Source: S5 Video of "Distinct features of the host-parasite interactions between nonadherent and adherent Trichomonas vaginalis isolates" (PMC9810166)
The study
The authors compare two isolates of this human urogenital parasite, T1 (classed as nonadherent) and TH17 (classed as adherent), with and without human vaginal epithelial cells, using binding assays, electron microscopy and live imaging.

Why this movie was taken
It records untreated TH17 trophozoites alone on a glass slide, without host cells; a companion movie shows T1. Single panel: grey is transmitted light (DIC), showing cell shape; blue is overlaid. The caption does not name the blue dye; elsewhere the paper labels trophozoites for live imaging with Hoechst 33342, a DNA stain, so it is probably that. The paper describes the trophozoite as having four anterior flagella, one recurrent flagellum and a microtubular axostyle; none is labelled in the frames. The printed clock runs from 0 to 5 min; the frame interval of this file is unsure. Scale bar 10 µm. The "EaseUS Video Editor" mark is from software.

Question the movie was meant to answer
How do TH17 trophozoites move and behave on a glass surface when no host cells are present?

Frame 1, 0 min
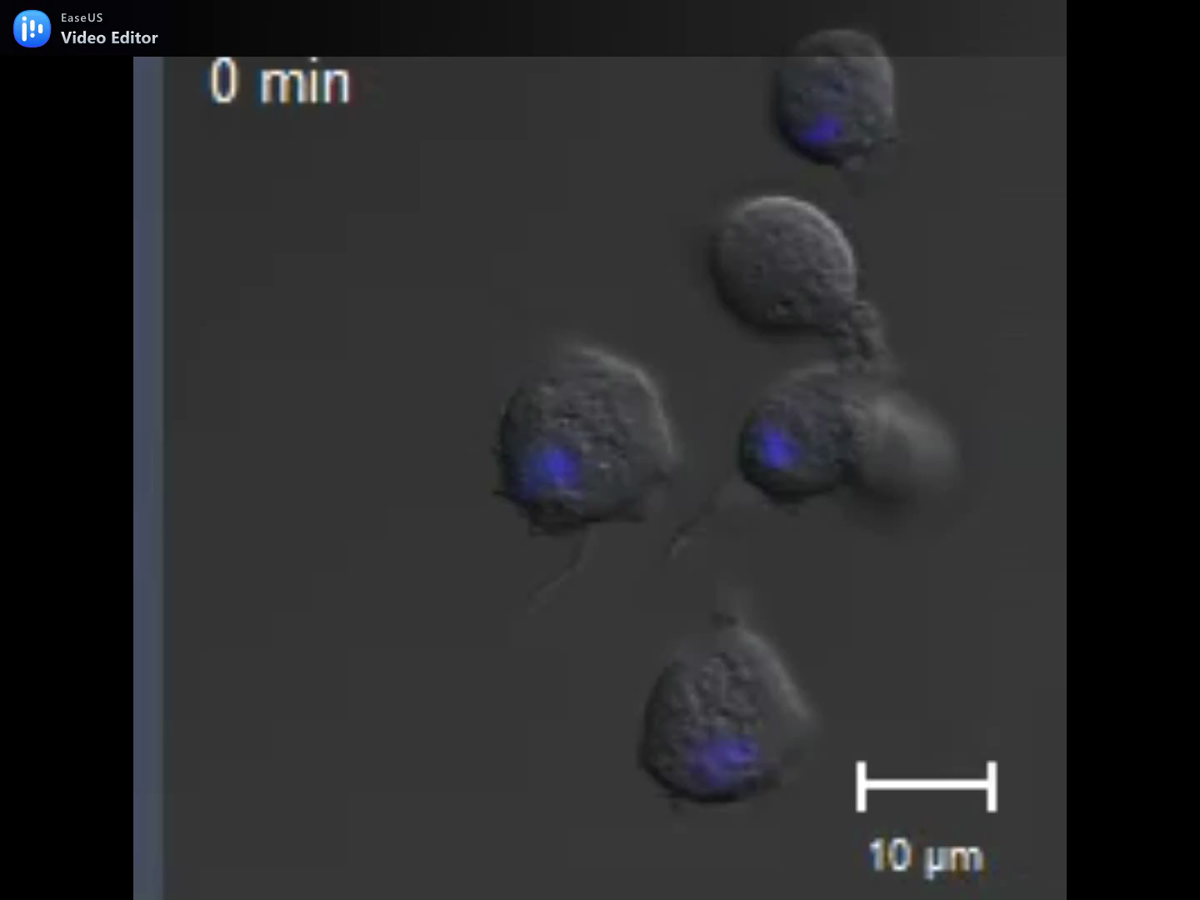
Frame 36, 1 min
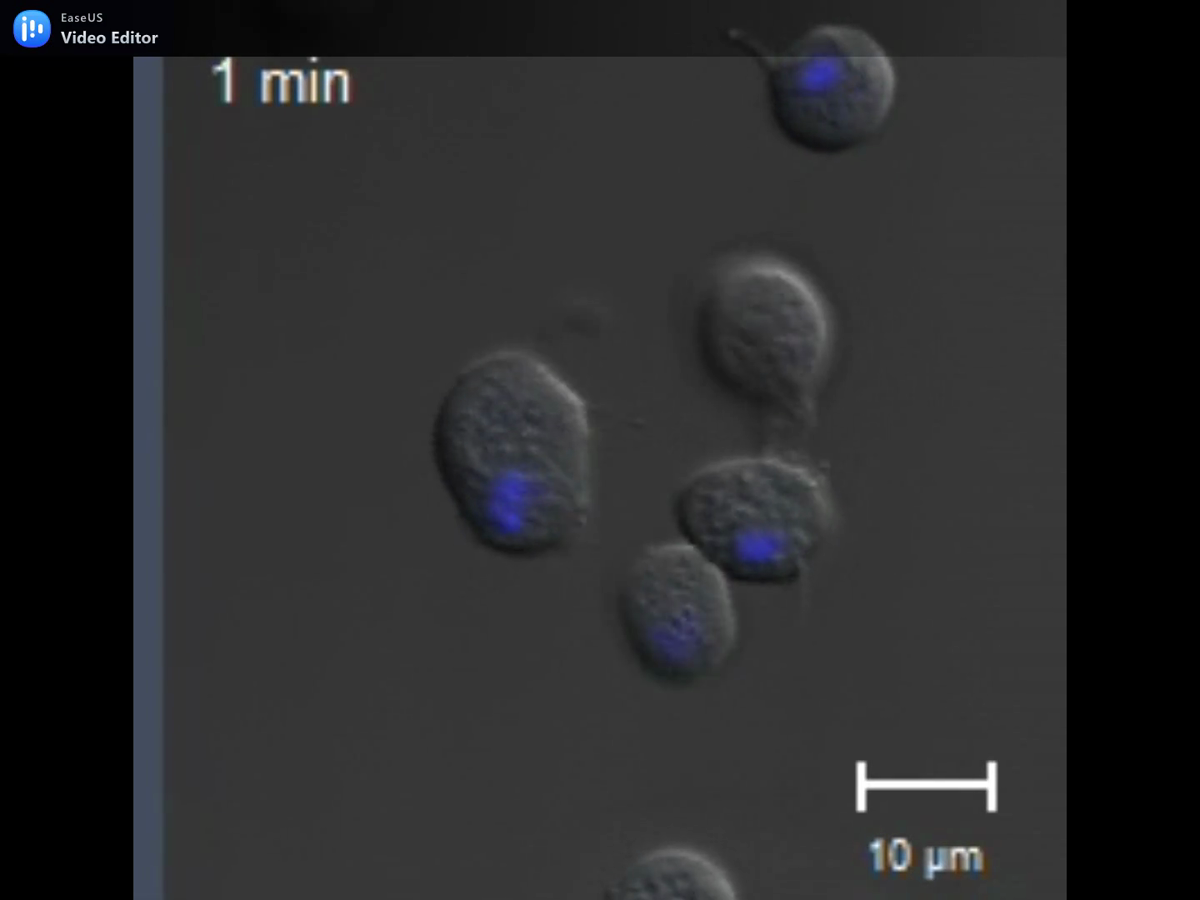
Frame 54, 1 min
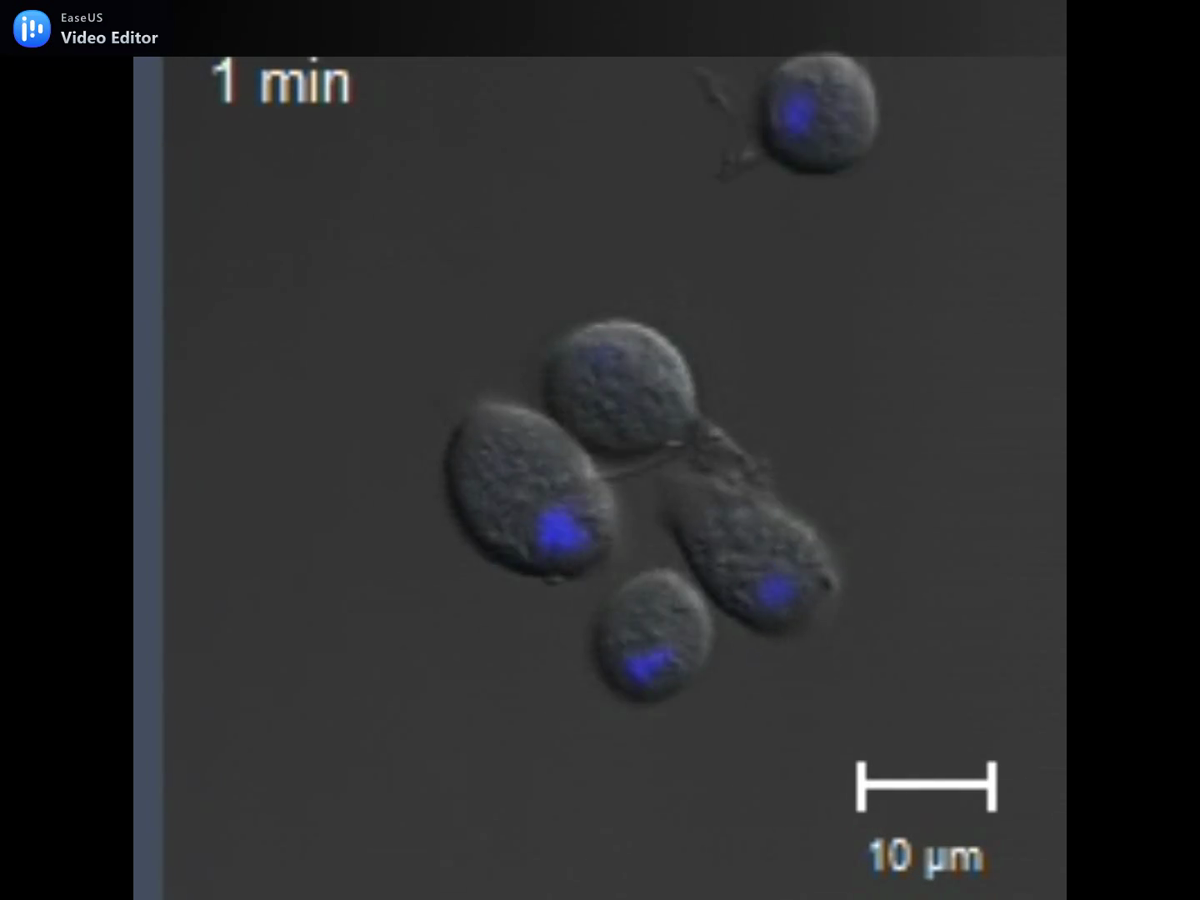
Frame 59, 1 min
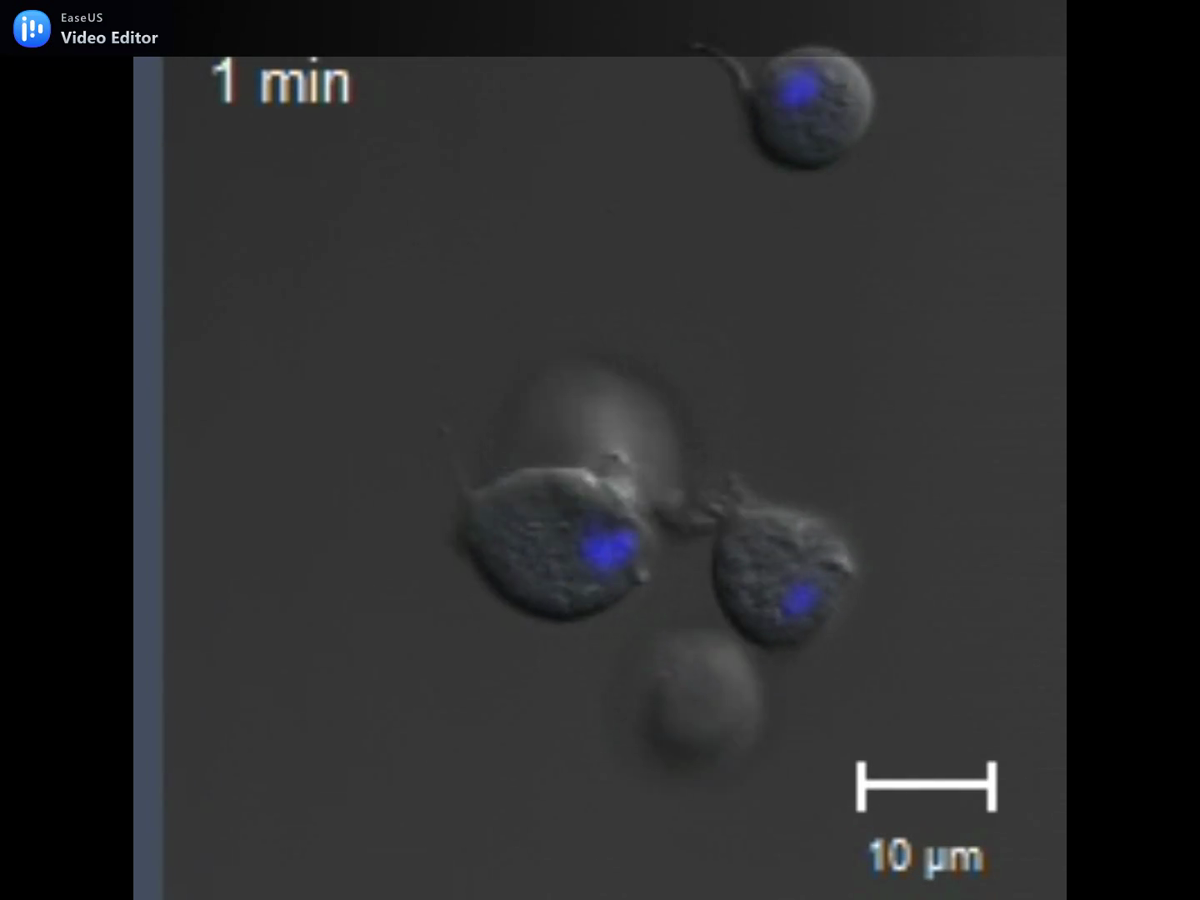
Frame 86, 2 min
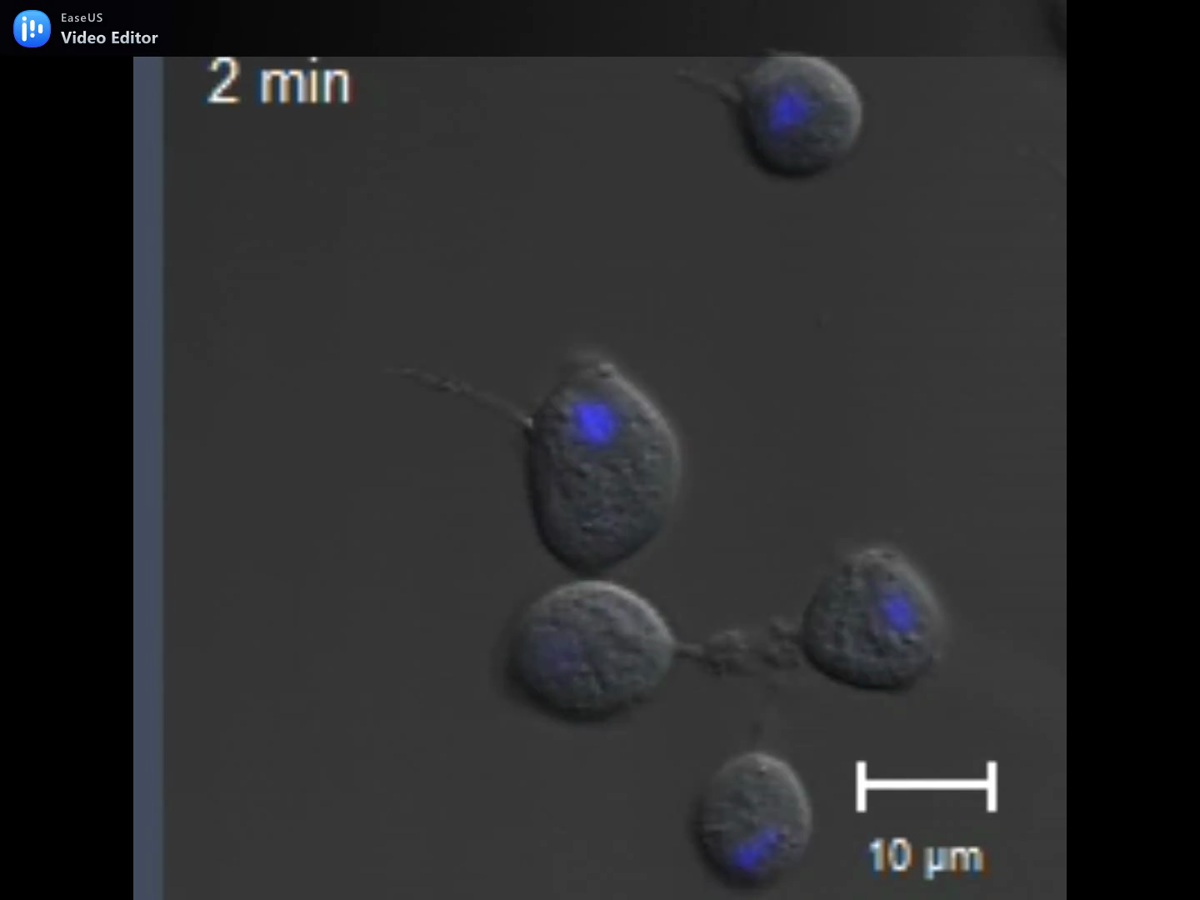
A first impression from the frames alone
Flagella keep to one flank of the nuclear end, the side toward which the cell turns. Seen in frames: when the nucleus is low, the flagellar base or flagella lie to its right (16, 122, 137, 229); when it is right they point up (61, 156, 160, 259); when it is at the top they point left (77-86, 168-174, 267); when it is left they point down (115, 206). The offset is repeatedly on the leading side of the rotation, although single images show splaying. Established knowledge: the trichomonad flagellar apparatus is asymmetric, with anterior flagella and a separate recurrent flagellum. Inference: the cell keeps the same face on the glass, so off-axis flagellar pull gives a steady torque. That would explain the turning without any sensing or decision.

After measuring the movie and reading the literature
One parasite circles with its flagella innermost
One Trichomonas cell on glass turned about two and a half times in the same direction, with its flagella always attached about 60 degrees to one side of its nucleus, on the inner side of the curve it followed.

Trichomonas vaginalis carries its flagella at one end, near the nucleus. The first reader noticed that in the largest cell of this movie the flagella stay on one flank of the nuclear end, the flank toward which the cell turns, and proposed that off-axis pulling makes it turn. The tests that this cause needs, immobilised flagella, fast imaging of the beat, or a cell on its other face, cannot be run here. The cause is untested.

The observation holds for that one cell. After dropping repeated frames, I marked the flagellar attachment on crops with the nuclear colour removed and with random rotation and mirroring. In 50 of 50 readable crops the attachment lay counter-clockwise of the nucleus, by 61 degrees on average (SD 16). Meanwhile the cell turned 914 degrees counter-clockwise. It moved with the nuclear end leading, the flagella on the inner side of the curve.

The offset looks like fixed anatomy. It was about 60 degrees in four readings from the first 27 frames, when the cell barely turned, and an anchored TH17 cell in S6 shows the same arrangement by eye without sustained turning. Three neighbours gave the same sign in nine of nine readings, but a fourth, the small top cell, had no consistent side (10 of 18). So four of five cells agree, most on few readings. That one face stays on the glass is inferred.

Evidence on the cause is mixed. Faster movement goes with faster turning (0.70), as a built-in curvature predicts. Against simple pulling, the cell moves about 69 degrees away from its flagella, the offset does not predict turn rate (0.17, p 0.23; a weak test), and the lower-left neighbour, with the same offset, drifted the opposite way (its mask is poor). A pivot on the flagellar flank is not established either: the smoothed track puts the slowest body point there, but the marked base moved no slower than the cell centre.

The source paper says TH17 cells 'swerved more or less in a circle' and that the axostyle periodically touches the glass. The passages and Figures 5 and 7 that I viewed give no handedness or flagellar side. Figures 4 and 6, fixed-cell images, were not opened. Searches found one-handed turning in other flagellates, from abstracts; the most relevant trichomonad propulsion paper could not be opened. What is left is one well-measured cell: a new case of a known kind, to be tested in many cells with known image orientation and fast imaging.

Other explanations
(1) Off-axis flagellar pull gives a steady torque (first reader), 0.3: for, constant sign and speed-turn coupling (0.70); against, the cell moves 69 deg away from the flagella, the offset does not predict rate, and the lower-left cell drifted the other way with the same offset. (2) Pivoting about a drag or contact site on the flagellar flank or under the cell, 0.3: for, slowest body point on that flank on the smoothed track; against, marked base points were no slower than the centroid, the track centre moves across the field, and any tight circle has a slow inner side. (3) Axostyle touching the glass as pivot, 0.2: the paper describes such touching; only 13 crops show a possible tip and its direction scatters (SD about 50 deg), so not testable. (4) Turning causes the offset by sweeping the flagella round, 0.05: against, full offset when barely turning, and the insertion was marked, not the shaft. (5) Marking bias, repeated frames or segmentation error, 0.05: mirrored crops agree and repeats were removed, but blinding was partial. (6) Neighbour contact or flow, 0.1: turning goes on at 5-7 deg/step when mostly clear of neighbours (frames 130-220); flow was not measured.

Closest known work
Nearest paper opened: PMC9810166 (passages, Figs 5 and 7): same movie, circling stated; left as new is the measured constant flagellar side and one-way turning of 1 cell. PMC8630684 (opened in passages): trichomonad flagellar structure; cites Lenaghan et al. 2014 for several beat modes with near-straight swimming and abrupt reorientation; passages read describe no persistent side. PMC3928946 (Lenaghan 2014, Tritrichomonas foetus propulsion): tried, not in the open collection, so the most relevant trichomonad paper is unread. PMC12053360 (title and abstract opening only): one-flagellum Chlamydomonas mutant turns mainly counter-clockwise under a coverslip; same general kind, other organism. PMC8249298 (abstract opening only): asymmetric beat gives circular sperm paths.

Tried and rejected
Automatic masks from local texture merged neighbours or cut the cell (a check gave no output); the improved mask was used and 23 of 160 images with areas over 33,500 px were dropped. Axis from the axostyle tip: 13 crops, SD about 50 deg, unusable. Offset against turn rate: nothing (0.17 and 0.11), a weak test. Pivot at the flagellar base: not upheld on marked points (9.2 against 9.1 px/step for the centroid). Offset sign in the top cell: not consistent (10 of 18), and its turning is ambiguous (step R = 0.14); its nucleus lies near the centre and fades in and out. Lower-left cell: drifted opposite to the prediction, weak because of merged masks. Displayed handedness may be mirrored by the microscope, so only relative sides are claimed.

